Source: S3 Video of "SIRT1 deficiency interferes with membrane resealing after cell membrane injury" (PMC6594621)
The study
The authors ask whether SIRT1, an NAD+-dependent protein deacetylase, has a role at the muscle cell membrane. They use muscle-specific knockout mice and, in cultured mouse C2C12 cells, injure the plasma membrane with a laser while inhibiting or knocking down SIRT1.

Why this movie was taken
It is the high-magnification control, C2C12 cells treated with PBS only, to be compared with cells given the SIRT1 inhibitor nicotinamide. Green is FM1-43, a membrane-impermeable dye in the medium, used to follow dye entry after injury. A 405 nm laser at 100% power irradiates a 1 µm x 1 µm area five times (about 20 s in total); the red cross and box presumably mark this site. Single-panel confocal view, 100x oil objective. By the methods, images are taken every 5 s for 20 s before injury, then during the injury series, then every 5 s for 4 min. The 55 frames carry no clock or scale bar, so exact frame times are unsure.

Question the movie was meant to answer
After laser injury of an untreated cell, how do the membrane at the site, the nearby cell interior and the dye signal change over time, if at all?

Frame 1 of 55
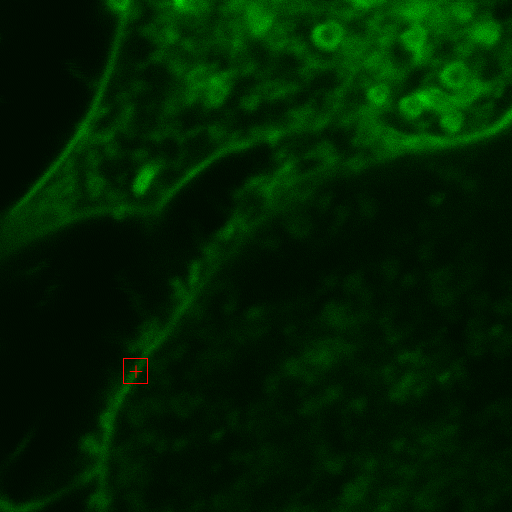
Two or more neighbouring C2C12 cells lie in medium containing FM1-43, a dye that fluoresces weakly in water and strongly once it inserts into lipid. Because it cannot cross an intact bilayer, it labels the outer leaflet of the plasma membrane and reaches internal membranes mainly through endocytosis. The upper cell shows this uptake clearly: its edge is bright, and many ring-shaped compartments carry dye in their limiting membranes, probably large endosomes or macropinosomes. The cell to be wounded, below it, holds only faint, scattered puncta, so it has probably internalised less dye, although the focal plane may add to the difference.

The laser target sits on this cell's free edge, a thin, continuous membrane line with small outward projections, perhaps filopodia or ruffles. A hole here would let dye reach abundant internal membranes, and Ca2+ would be expected to enter too. In other cells, Ca2+ entry triggers vesicle exocytosis and fusion, annexin assembly and membrane remodelling that reseal the gap. The dye reports membrane access and accumulation, not these molecules.

For now the barrier appears intact: FM1-43 is no brighter at the target than along the adjacent membrane, and the cytoplasm behind it stays dim. This is the uninjured baseline.

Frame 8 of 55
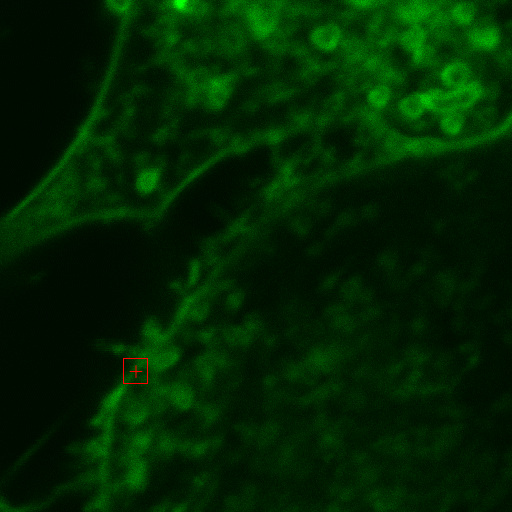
The wounded cell has been breached, most likely by the laser, and FM1-43 is spreading into it from the target. The edge stays continuous and the cytoplasm dim through frame 5. At frame 6 dye-positive bodies fill the cortex on both sides of the target, and the signal within about 2 µm of it (taking the box as 1 µm) has more than tripled. Frame 6 may be the first image after the roughly 20 s laser series, so the onset is not resolved. Labelling then keeps growing: 3–5 µm inward it rises by nearly half between frames 6 and 8, and it is already climbing 8–10 µm away. This graded spread argues that dye is still moving inward.

The signal is patchy because the dye lights up in lipid rather than in cytosol, so the bodies are probably vesicles, ER or other organelles near the wound. Infolded membrane or rapid vesicle fusion could look similar. The neighbour's edge stays largely the same, which argues against a focus shift.

The membrane in the target keeps roughly its earlier brightness while its flanks brighten, which could mean a gap or bleaching. Away from the neighbour, the adjacent edge becomes a thick, bright strip; on the other flank a thin outward projection appears. Local membrane remodelling has begun.

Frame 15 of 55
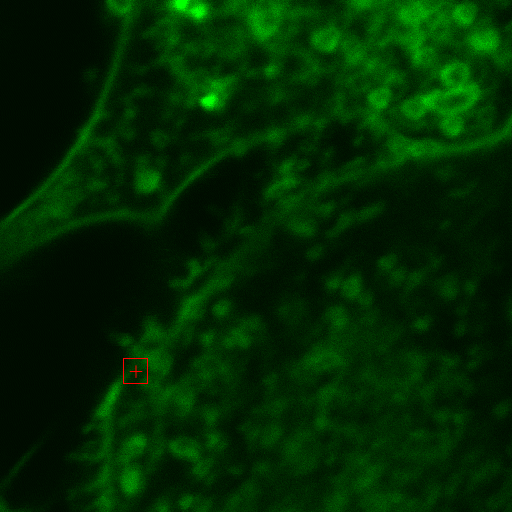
Dye is labelling membranes ever deeper in the wounded cell, and the amount in this plane is still rising. Signal within 2 µm of the target peaks around frame 10 and then slips a little, whereas 10–15 µm away it climbs by more than half between frames 8 and 15, as rounded and elongated bodies there become distinct. The loss near the wound is far too small to supply that gain. FM1-43 is therefore probably still entering, or reaching fresh lipid in this plane from above or below it; binding to membranes on the way would slow its spread. Endocytosis from the labelled cortex could add to this, so the deeper signal alone does not prove that the hole is still open.

The cortex is also being reorganised. A large body just inside the target looks ring-like around frames 10 and 11, as a dye-lined vesicle would, then becomes diffuse; it may have fused, collapsed or left the plane. The bright strip of edge beside the target, away from the neighbour, persists at about 1.5 times its earlier brightness, while the membrane in the target itself dims. The strip could be accumulated or folded membrane, but no patch covers the target, so resealing is unproven.

In the uninjured neighbour, a very bright punctum appears within one frame, at frame 11, and stays; a dye-rich endosome probably moved into the plane or fused there.

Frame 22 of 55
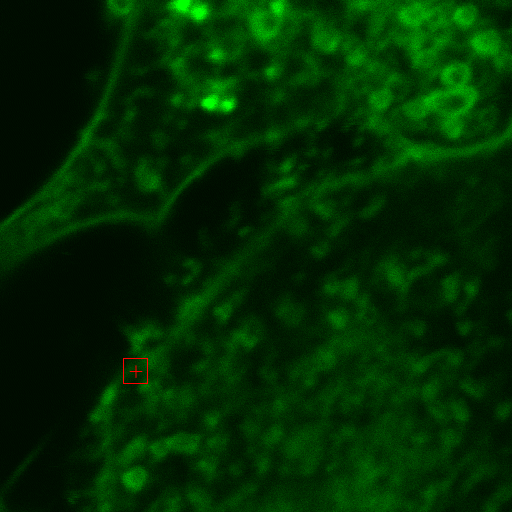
The wounded cell keeps gaining dye, but more slowly, and the gain is almost all far from the wound. Signal 10–15 µm from the target rises by another 30–40%, and some faint bodies there now look curved or elongated, as mitochondria or ER tubules might. Signal just behind the target falls by several per cent. Dye already inside is probably moving onto deeper membranes, but the losses near the wound cover only about a seventh of the gains elsewhere, so some FM1-43 is still entering the cell or reaching this plane. Averaged over the cell, the rise per frame is about a third lower than in the previous interval, as a shrinking leak or filling lipid would produce. In human myotubes, dye gain after a similar laser wound levels off after about 80 s (PMC7409186); this cell shows no plateau yet.

The wounded edge is still being remodelled. Beside the target, the small projections merge into a branched, loop-like protrusion by about frame 19, and on the other side the thickened edge shortens into discrete clumps. Ruffling, blebbing or membrane shedding could explain this; no compact repair cap is visible over the target.

The uninjured neighbour's vesicles also move: a second bright punctum appears beside the earlier one by frame 17 and stays, so not all vesicle motion is a wound response.

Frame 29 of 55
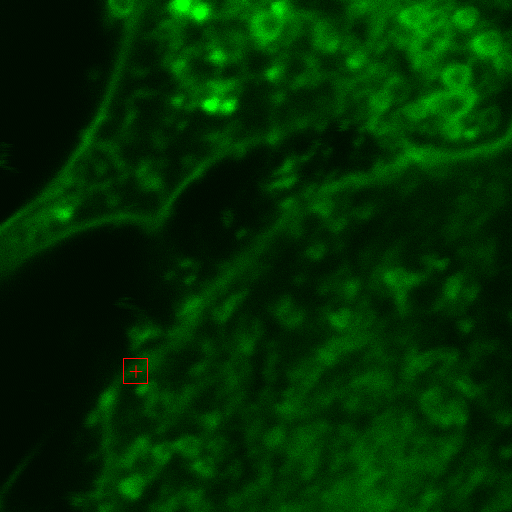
Dye labelling inside the wounded cell is still growing, though ever more slowly. Signal 10–15 µm from the wound rises by 16–21%, while it falls by about a tenth just behind the target, so the gain deep inside exceeds what leaves the cortex. A small residual leak, dye still settling into lipid, or uptake by endocytosis could each supply the difference. Deep in the cytoplasm, the haze gradually resolves into elongated bands separated by dimmer gaps, and a curved body far from the target broadens into a horseshoe. FM1-43 is probably partitioning into ER or mitochondrial membranes that are themselves moving or changing shape. Swelling after Ca2+ entry is possible, but a small focus shift could also alter these outlines.

A small body just inside the target becomes more distinct although the cortex around it does not brighten. This fits slower entry and does not prove a seal. Farther along the cortex, an elongated dye-positive body separates into rounder pieces, suggesting vesicle movement or fission. The protrusion beside the wound persists in a more compact form, so edge remodelling has slowed.

The uninjured neighbour gains a bright punctum near its narrow end by frame 27, again consistent with ordinary endosome traffic.

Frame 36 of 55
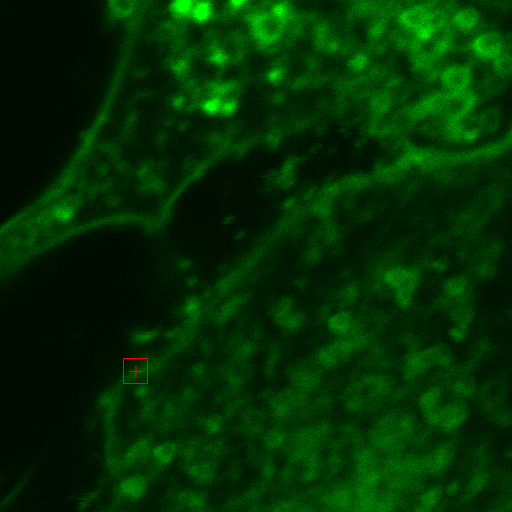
Membranes deep in the wounded cell are changing from hazy bands into compact, rounded bodies, while dye labelling there still creeps upward: about 8% over the whole cell in this plane and twice that around 12 µm from the wound. The cortex behind the target gains none. The Y-shaped body thickens and its stem shortens, the horseshoe becomes a sharper C, and a ring with a dim centre emerges from diffuse signal by about frame 34. Near the far side, a small body appears joined to the one above it by a curved tail by frames 35–36. In other wounded or Ca2+-loaded cells, mitochondria fragment within minutes (PMC7044169), and Ca2+ influx accompanies breakup of both ER and mitochondria in HeLa cells (PMC11633230). A similar response is possible here, but FM1-43 cannot identify these organelles. The neighbour's vesicles stay sharp, which argues against a large focus shift, though not a small local one.

At the wounded edge, the adjacent protrusion flattens to a short strip and the clumps on the other side fade into a smoother line. Retraction or shedding is probable. The membrane in the target is again about as bright as before injury, though broader. Slowing uptake and a restored edge signal are compatible with resealing, but the continuing rise means a small leak cannot be excluded.

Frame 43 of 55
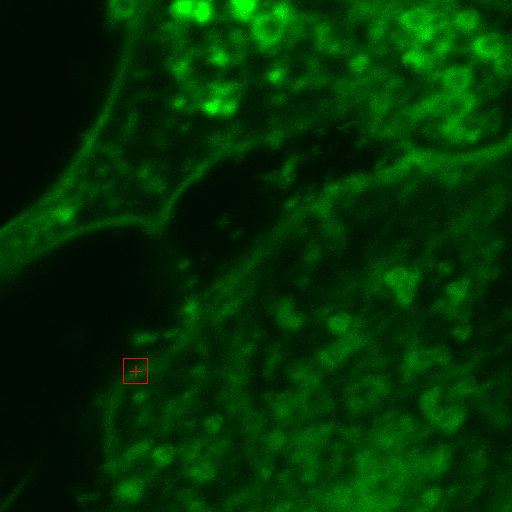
Dye uptake by the wounded cell is slowing towards a plateau but has not stopped: signal averaged over the cell rises about 6%, mostly deep inside, and the cortex behind the target does not brighten. The Y-shaped and C-shaped bodies keep their outlines, and the dim-centred ring changes little, so the rounding seen earlier has slowed. Near the far side, the curved tail of the small body dims and the body now looks nearly separate from the one above it, through fission, movement or a slight focus change. A faint dye-positive bulge also appears beneath the contact with the neighbour by frame 39, probably an organelle moving in or a local infolding.

At the wound, the clump beside the target fades into a thin, dim edge while the short strip on the other side persists. Net dye entry is probably small by now, as resealing would produce. Membranes filling with dye, or bleaching that masks part of a leak, could look the same, and ordinary endocytosis may supply some of the remaining rise, since the unwounded neighbour brightens slowly too.

The neighbour's vesicles remain active: one bright compartment enlarges by frame 38 and another appears by frame 41, consistent with continuing endosome traffic.

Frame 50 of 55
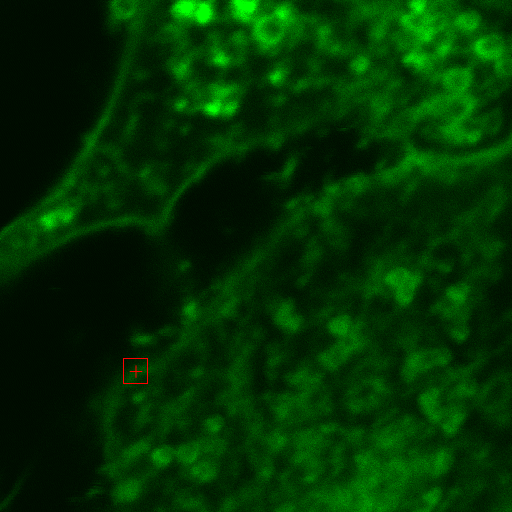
The wounded cell comes closer to a plateau: signal averaged over the cell rises only about 4% in this interval, and the cortex behind the target is flat or very slightly brighter. No new front of FM1-43 spreads from the wound, so net entry is small. Resealing is the likely reason, though nearly saturated membranes or bleaching that offsets a leak remain possible, and slow endocytic uptake could account for part of the remaining gain.

Organelles inside still move and change shape. The C-shaped body's bend narrows and dims slightly while its two arms brighten; constriction or a slight focus change could do this. The dim-centred ring keeps its form. A dim, rimmed space around a small body, between the Y-shaped body and the contact with the neighbour, widens by about frames 45–47 and could be a vacuole. The small body near the far side again looks linked to the one above it, which weakens the earlier suggestion of fission.

At the edge, the strip beside the target persists without growing into a cap, while the membrane on the other side stays faint. Small dye-positive specks in the gap between the cells fade, probably fine protrusions or shed membrane leaving the plane.

The neighbour's narrow-end punctum becomes a bright pair from frame 44, consistent with continuing endosome traffic.

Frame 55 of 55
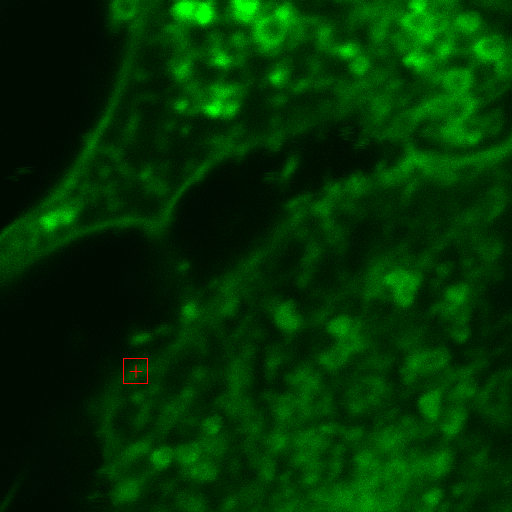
The wounded cell ends the recording with dye labelling still creeping up, by about 3% in the last five frames, and no new wave of FM1-43 from the target. Averaged over the cell, the rise per frame is now about one-eighth of that just after injury, though still roughly twice the pre-injury drift. The cortex near the target is below its early peak but well above its starting level, the adjacent strip persists without becoming a cap, and the small body just inside fades. Over the whole movie, a rapid cortical rise followed by slower labelling of deeper membranes and a steadily falling rate fits a breach that probably resealed. A small leak, filling lipid or endocytosis could sustain the late rise, and the repair machinery itself is unlabelled.

Internal membranes are still moving. The C-shaped body's bend dims to about half the brightness of its lobes, and the upper lobe becomes compact and triangular, so fission is more likely, though a thin or out-of-plane link could remain. The dim-centred ring fills in and becomes less distinct. The rimmed dim space near the Y-shaped body shrinks from about frame 53, perhaps a vacuole collapsing or leaving the plane.

The neighbour gains another bright punctum by frame 53, so its vesicle traffic continues.

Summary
An intact plasma membrane excludes FM1-43, which fluoresces in lipid; a breach lets it label internal membranes. Images after injury are about 5 s apart. Frames 5 and 6 probably bracket the roughly 20 s laser series: 55 frames fit the protocol best without images in between, and the neighbour changes about as much across that step as over three or four ordinary frames. Distances take the box as 1 µm.

Through frame 5, the target cell's edge was continuous and its cytoplasm dim. At frame 6, dye-positive bodies filled the cortex on both sides of the target, probably because the laser opened the membrane. Labelling then spread inward, becoming detectable about 15 µm away by frame 11. Signal within 2 µm of the target peaked near frame 10 and fell, while the rest kept rising at a falling rate to the end: about half the total gain was reached by frame 15–16, 84% by frame 36 and 91% by frame 43. Edge protrusions formed, then shrank. From about frame 29 to 43, deep bodies became compact or curved.

In other cells, Ca2+ entry drives vesicle fusion and annexin assembly that reseal such wounds. Resealing is likely here, but neither it nor that machinery was seen directly. The neighbour kept trafficking dye-filled vesicles throughout.

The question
The movie answers this partly. Dye signal rises near the injury between frames 5 and 6, spreads inward as a graded wave, then slows without fully levelling off. The membrane at the target dims around frames 10–18 and regains its starting brightness by about frame 29 as a broader band. A bright strip of edge beside it lasts from frame 6 to about 22 and then fades, adjacent protrusions are reduced, and no bright cap covers the target. The nearest cortex ends dimmer than at frame 15, but deeper membranes are brighter than ever.

This fits declining entry and probable resealing. In assays on human muscle cells, a plateau in dye gain marks repair and unabated gain marks failure (PMC7432481); human myotubes level off after about 80 s (PMC7409186), when this cell had made under two-thirds of its gain, and a weak continuous rise was scored as undetermined there. Local losses are far too small to supply the deep gain, so redistribution within this plane is not enough. A small leak, dye arriving from other planes or endocytosis could sustain it; the neighbour also brightens slowly. The curve cannot date closure. One untreated cell says nothing about SIRT1. For orientation, the single nicotinamide-treated cell at this magnification reaches half its gain later (about frame 22), whereas the single control-siRNA cell gains little and levels off by about frame 20, so cells vary.

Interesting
1. Deep organelles change shape after injury: diffuse bands become compact bodies, and a C-shaped one nearly separates into two lobes (frames 29–55). This could be Ca2+-driven mitochondrial or ER fragmentation, known from other cells (PMC7044169, PMC11633230). Confidence in the shape change is moderate, in its cause low. Mitochondrial and ER markers, z-stacks and Ca2+-free medium would test it.

2. The edge beside the wound brightens into a strip, then loses distinctness and protrusions, and specks in the intercellular gap fade (frames 6–55). The cell may gather, then shed or internalise damaged membrane, although bleaching or drift could contribute. Confidence is low to moderate. A plasma-membrane protein marker, ESCRT-III imaging and a sham scan would separate these.

3. The unwounded neighbour gains bright puncta (frames 11–55), some within a single frame and then lasting, including a pair at its narrow end. Dye probably concentrates through ordinary endocytosis, which, if similar in the wounded cell, would add background labelling there. Confidence that puncta increase is high, in the cause moderate. Uninjured fields and an endocytosis inhibitor would test whether the wound matters.

